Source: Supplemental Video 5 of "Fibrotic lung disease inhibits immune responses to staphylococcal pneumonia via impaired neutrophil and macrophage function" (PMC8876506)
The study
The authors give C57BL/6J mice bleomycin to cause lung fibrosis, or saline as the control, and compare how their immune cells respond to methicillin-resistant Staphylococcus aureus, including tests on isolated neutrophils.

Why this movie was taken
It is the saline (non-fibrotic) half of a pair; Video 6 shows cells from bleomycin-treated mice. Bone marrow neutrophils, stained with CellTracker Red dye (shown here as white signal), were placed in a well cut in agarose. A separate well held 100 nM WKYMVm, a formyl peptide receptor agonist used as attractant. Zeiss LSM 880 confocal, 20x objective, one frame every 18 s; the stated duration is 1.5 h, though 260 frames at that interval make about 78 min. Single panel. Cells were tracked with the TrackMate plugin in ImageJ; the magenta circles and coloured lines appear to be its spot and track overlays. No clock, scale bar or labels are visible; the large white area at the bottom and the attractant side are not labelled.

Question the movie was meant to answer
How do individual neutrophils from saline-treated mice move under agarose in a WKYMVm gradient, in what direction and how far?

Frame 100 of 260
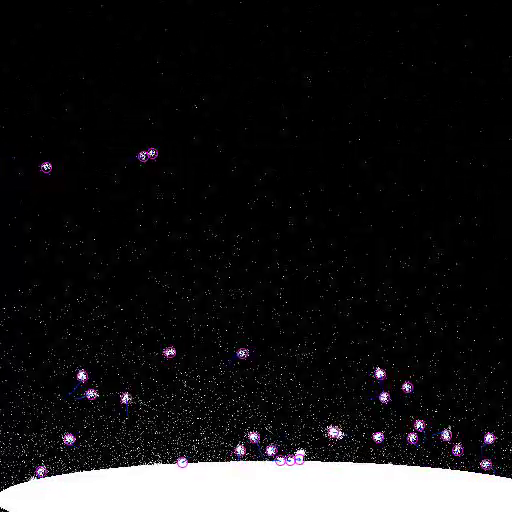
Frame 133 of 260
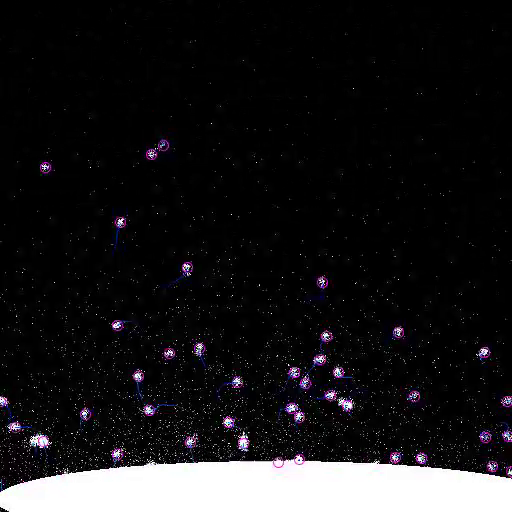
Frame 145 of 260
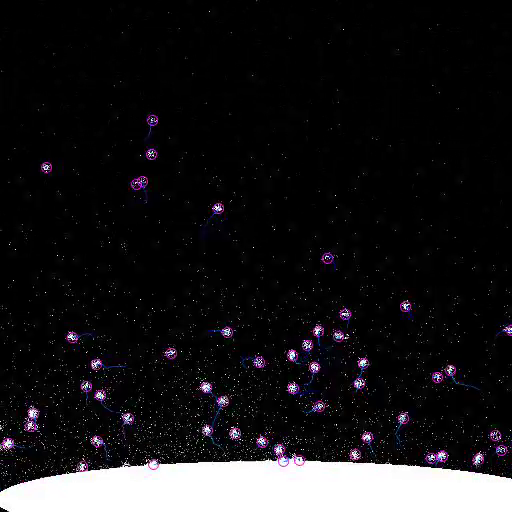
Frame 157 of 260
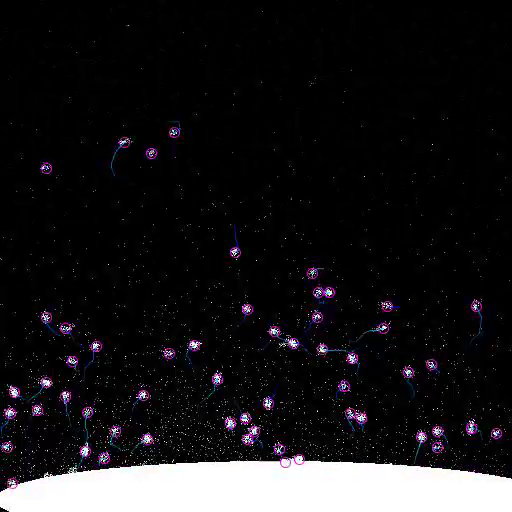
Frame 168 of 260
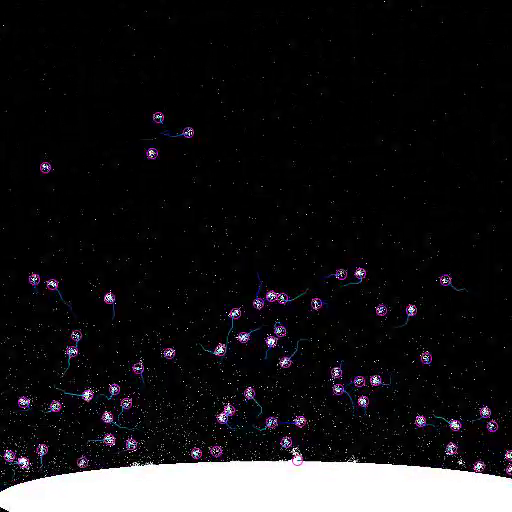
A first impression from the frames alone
Vanguard neutrophils keep returning to one immobile cell, and one finally arrests beside it. Seen: the central outlier turns toward this immobile neighbour and overlaps it around frames 97-104. It moves on, comes back to touch it around 126-134, then leaves again. The left-side leader sweeps in around 157-163 and collides with that mover a short way beyond the immobile cell. One of the two then returns into contact around 186-203 and stays about two diameters away from about 212 to 260. Another left-side vanguard cell comes within roughly three diameters near 222 before turning off. The notes treat these as separate events and call a lone contact uninformative; together they look like repeated visits to one site. Established: dying neutrophils can seed LTB4-driven swarms, and mitochondrial formyl peptides act on the same receptor family as WKYMVm. Inference: the immobile cell may be a weak local source competing with the distant gradient, and the final arrest may be local capture. Chance remains possible because few cells explore this region, and identities are lost in the collision.

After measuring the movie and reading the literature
One neutrophil keeps revisiting a stationary neighbour
One of three neutrophils that came near a motionless stained cell touched it three times over about half an hour and then stopped beside it, but the other two moved on and other isolated motionless cells drew no visible attraction, so a cause cannot be given from this single track.

What decides the cause is missing: nothing in this movie reports cell death, calcium or LTB4, and the comparisons that could be run do not show general attraction. What is seen is one cell.

A neutrophil climbing a formyl-peptide-receptor gradient is expected to keep going. Cell A instead reaches a stained cell (I1) that never moves, overlaps it at frames 100-105, wanders about 36 px away, returns at 133-137, leaves to 41 px, returns at 190-197, and from about 206 to the end sits roughly 17-18 px from it, shuffling slightly.

The first reader listed several visitors. Dye brightness across the frame-163 collision suggests that the dim cell before it is the dim cell that stays, and the bright one leaves. So 1 of 3 nearby cells returned; B and C passed once and left.

Is it attraction? Reshuffling A's own motion gives two more contacts in about 2% of runs (0.4-6.5% by cut-off), and other cells' motion under 1%. A also turned toward I1 more than an undirected simulated walk does (0.3% of runs), and few random positions collected two returns. Pure coincidence is therefore uncomfortable, but cell and target were picked because they looked striking.

Against attraction: turning pooled over automatic tracks around I1 is within the range of random positions; a second stationary cell had no visitor; a third drew no turning over 86 steps. In Video 6, 11 deeper stationary cells draw none, while 15 near the crowded well show a small excess that crowding might produce. One other cell in this movie stopped with no stationary partner at the time.

The reading I keep, at about even odds, is a lingering cell that re-meets a neighbour and then stops. It has its own difficulty: A moved at about half the speed of B and C but at 82% of the mean of 27 other tracks before frame 193, so it was not clearly failing. A weak source that only some cells follow, or a substrate defect, remains open.

The paper's Figure 6, text and Supplemental Table 1 give population numbers, distances and averaged track values, not this event. Nearest known is the still pioneer neutrophil that seeds wound swarms (PMC8298094); left as new is a single repeated visit without wound or swarm. Formyl peptide overriding intermediate attractants (PMC3897492) counts against a weak LTB4 source. A useful test would place many isolated killed neutrophils ahead of the front, with and without BLT1 or receptor blockade, scored against random positions.

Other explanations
1. I1 is a weak local attractant source (for example LTB4, or formyl peptides from a dying cell), about 25%. For: A's returns and turning bias; straight first approach from 53 to 12 px (cosine to I1 0.5-1.0) and mostly directed third approach; low null probabilities; small excess turning at the shallow Video 6 sites. Against: 1 of 3 cells only; pooled turning not significant; nothing at I2, I3 or 11 deeper Video 6 sites; no cluster by f260; A parks 17-18 px off rather than on I1.
2. Local substrate feature (agarose defect, debris, adhesive patch), about 15%. For: A stops beside, not on, I1. Against: B crosses nearby with no visible stop. No brightfield to test it.
3. A confined by its own trail or secreted LTB4, about 5%. Nothing in the movie reports it.
4. Identity swap in the f163 collision, so two cells made the visits, about 5%. Mean brightness argues against; ranges overlap slightly.
5. Tracking or display artefact: rejected for the contacts, which are visible in the raw white signal; I1 and I2 drift about 2-3 px over the whole movie.

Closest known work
Nearest opened: PMC8298094 (passages): zebrafish wound swarms begin at one rounded, non-motile pioneer neutrophil. Same: a still neutrophil as focal point. Differs: wounded tissue, many cells converge and stay. Left as new here: one cell repeatedly touching an isolated still cell under agarose in an agonist gradient, without a swarm; a single event of unknown cause.
PMC7372224 (opened): neutrophils decelerate with a calcium flux on contact with necrotic tissue or clustered neutrophils. Differs: A leaves after two contacts; no reporter here.
PMC9038224 (opened): review of swarming, LTB4, desensitization, re-routing out of clusters.
PMC3897492 (opened): back-and-forth migration between imposed opposing IL-8 and LTB4 gradients; formyl peptide suppresses intermediate attractants, which counts against a weak LTB4 source here.
PMC8262914 (opened): LTB4-bearing exosomes from neutrophils in fMLP gradients under agarose guide the cell itself and followers; return to a still cell not described in the passages read.
Nine searches listed no direct report; titles and openings only, so absence is not shown.

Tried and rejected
Occupancy around I1 vs random points: high (78 frames within 20 px, top 4%) but mostly one cell's dwell, so not independent. Automatic linking swapped A with I1 at contacts; its visit, dwell and return counts at I1 and I3 are not used as results, and A was followed in hand-started segments. I2 turning (-42 deg) has only n = 5 and is uninformative. First Video 6 analysis held duplicate sites and was redone with 26 separate sites. The claim that several vanguard cells return was reduced to 1 of 3. Automatic arrest lists (10 in the main movie, 29 in Video 6) include always-still cells and tracker swaps; only (417,344) was checked by eye. The label "slow cell" was weakened by the 27-track comparison.

